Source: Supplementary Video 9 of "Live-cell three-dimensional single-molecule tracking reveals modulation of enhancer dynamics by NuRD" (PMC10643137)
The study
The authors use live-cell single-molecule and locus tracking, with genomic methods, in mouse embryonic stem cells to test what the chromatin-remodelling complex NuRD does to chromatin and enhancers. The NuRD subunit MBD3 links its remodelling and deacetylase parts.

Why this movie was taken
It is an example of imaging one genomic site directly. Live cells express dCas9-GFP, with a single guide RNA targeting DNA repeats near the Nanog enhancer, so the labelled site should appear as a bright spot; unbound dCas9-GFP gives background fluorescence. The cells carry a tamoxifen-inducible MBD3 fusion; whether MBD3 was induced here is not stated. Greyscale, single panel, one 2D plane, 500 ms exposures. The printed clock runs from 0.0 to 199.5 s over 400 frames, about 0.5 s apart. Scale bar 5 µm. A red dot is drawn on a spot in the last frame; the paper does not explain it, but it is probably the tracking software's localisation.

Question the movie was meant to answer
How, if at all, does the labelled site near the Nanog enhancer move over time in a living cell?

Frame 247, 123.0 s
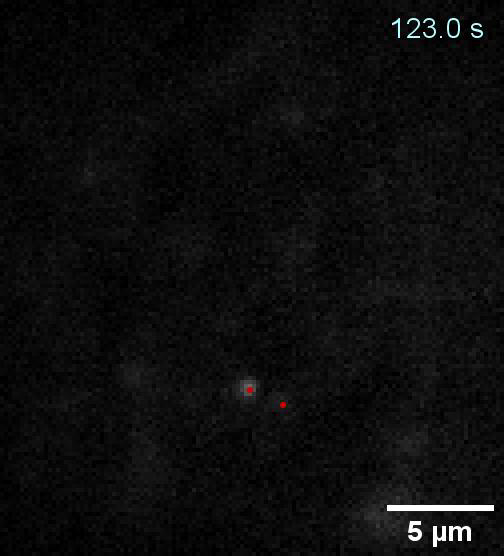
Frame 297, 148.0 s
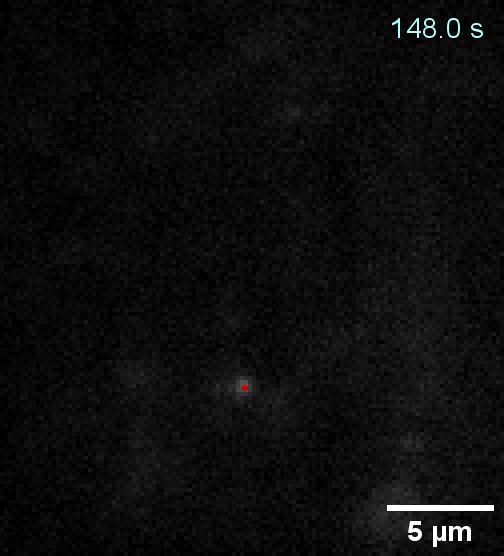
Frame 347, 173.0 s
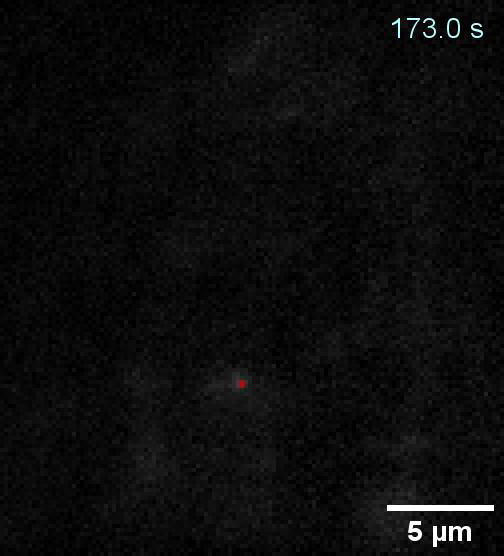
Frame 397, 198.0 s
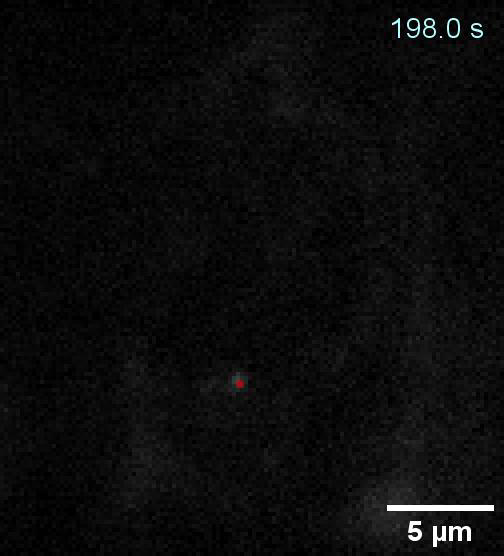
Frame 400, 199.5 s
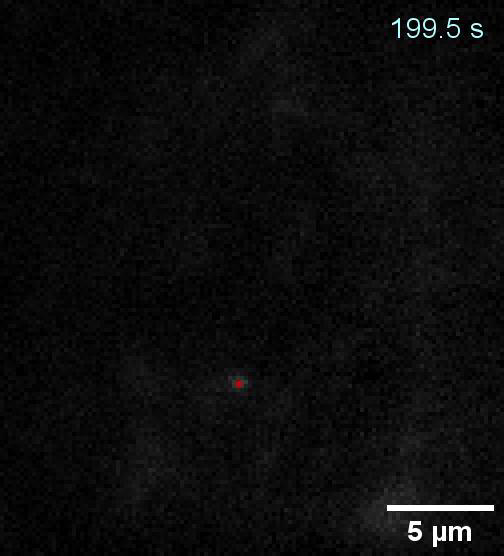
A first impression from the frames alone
Three local changes fall within about 10 s: the bright locus shifts, its companion is lost, and a diffuse patch appears on the far side. Seen: the fainter focus cannot be picked out in single exposures by about 139.5-142.5 s. The bright focus then moves about 0.3 µm away from it (144.5-153 s), and a diffuse patch appears beside the bright focus on the opposite side. The patch is clear at 153.5-173 s and almost gone by 199.5 s. The bright focus stays compact through the shift, and the nucleoli do not share the fast move. Inference: a small chromatin neighbourhood near the nuclear edge may have tilted or rolled, carrying one labelled object out of the focal plane and another into it. A third dCas9-bearing object rising into focus, a nuclear-envelope deformation, or chance timing combined with bleaching are alternatives. A rearrangement on the 1-3 µm scale would mean that the locus's step is not private to its own fibre.

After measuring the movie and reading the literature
Three changes near a Nanog spot, loosely timed
In one cell, a labelled site near the Nanog gene shifts by about a quarter of a micrometre while a neighbouring spot fades and a haze beside it brightens; the three start up to 30 seconds apart, and this combination occurs at only one of the site's four large shifts, so it cannot be told from chance.

The movie follows a dCas9-GFP label near the Nanog enhancer in one mouse embryonic stem cell. A bright focus and a fainter one lie about 2 µm apart near the lower nuclear edge. The first reader saw, within about 10 s, the fainter one lost, the bright one step away and a haze appear on its far side.

The deciding measurement, depth, cannot be made in a single 2D plane, and this is one event in one cell.

All three changes exist, but their timing is looser. With tracking marks masked, the fainter focus dims from 114 to 154 s, the haze brightens from 132 to 147 s and the bright focus steps from 144 to 150 s; the onset intervals do not overlap, while the ends lie close together. The nucleoli move by no more than a quarter pixel, and the same test recovers a planted shift.

The haze is not new: it was present in the first 80 s, sank by 90-130 s and returned. Its return is genuine, in absolute counts, and the largest rise of 148 regions, though one unrelated region rose almost as much.

The bright focus made four large steps. The fainter focus dimmed at three of them; the haze rose at one, fell at two and was flat at one. Over the whole movie, haze changes are unrelated to step size (p = 0.58), but the fainter focus does tend to dim with steps (r = -0.33). Thus the fading companion may share the locus's movement, while the haze has no demonstrated link to it. The companion had also faded and recovered earlier, which permanent bleaching cannot do. It broadened in the late fade, as defocus predicts, but not in the earlier one, so focus is likely but unproven.

I conclude, at about 55%, a stepping locus with a companion partly moving through focus, plus a coincidental haze. A local tilt remains possible, about 15-18%: the nucleoli are still and the foci correlate in x, but in y they are opposed. A third body entering focus is about as likely. The one matching window is the event itself, so chance cannot be measured.

The paper plots fast Nanog steps (Fig. 4a) and says chromosomes and cells move over longer times, but nothing I read mentions these neighbours; Extended Data Figs 6 and 7 were also viewed. Correlated micrometre-scale chromatin dynamics are known. In the one Tbx3 cell a patch also rises slowly, but its loci move too, so it is not a clean control.

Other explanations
1. Local tilt or roll of a 1-3 µm neighbourhood (the reader's idea): about 18%. For: bright spot and companion dim while the patch brightens; nucleoli stay still; companion dims at 3 of 4 large steps; the two foci correlate in x displacement, r = 0.41-0.49. Against: y displacement correlates at -0.26 to -0.40; staggered onsets; patch rises at 1 of 4 steps and falls at 2 of 4.
2. Shared local in-plane motion of the two foci with focus change but no link to the haze: included in the main reading; not separable here.
3. Envelope or cell-edge deformation, or a third dCas9-bearing or autofluorescent body rising into focus: about 20%. For: site near the lower nuclear edge; other slow-bleaching blobs nearby; patch rise begins before the step. Against: nothing measured excludes it; no envelope marker.
4. Bleaching and unmasking alone: about 5%. For: nucleoplasm fell from 50 to 10. Against: absolute rise of the patch and threefold fall of companion/spot ratio.
5. Tracker or compression artefact: below 2%.

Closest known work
Nearest opened: PMC10643137 (source): same, recurrent fast steps of a Nanog-linked locus; differs, nothing on its neighbours.
PMC7168861 (Hi-D, opened in passages): same, chromatin dynamics correlated over 0.3-3 µm, which makes shared local motion ordinary; differs, bulk DNA, no labelled-locus step or tilt.
PMC3471959 (opened in passages): same, caging and hops in the nucleus; differs, injected beads under force.
PMC10022681 (opened in passages): same, CRISPR-labelled loci tracked live; differs, tethering and compaction.
Not opened, abstracts only: PMC9225503 (coherent Pol II motion over about 1 µm), PMC9882297 (paired loci in fly embryos).
What is left as new: only an anecdote, one event in which a neighbour's fade and a haze's brightening end near the time of a step. Seven searches found no report of local tilting seen this way.

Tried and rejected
Nuclear shift: none beyond a quarter pixel, with an injected-shift control. Patch positions from fits: not trusted, the fit sat on its bound at 90-140 s. The two patch estimates disagree at the 80 s step: the free fit gives 13 to 15, the ring-corrected region -3.0; neither shows the event's rise. Patch as the spot's halo: rejected, patch/spot ratio rises about fourfold. Link of patch to step size: none. Link of companion dimming to step size: present, against my first reading. Companion broadening as a defocus test: positive at 138-147 s, not at 27-35 s. Tbx3 as a step-free control: withdrawn. Video 11 as a replicate: ends too early.

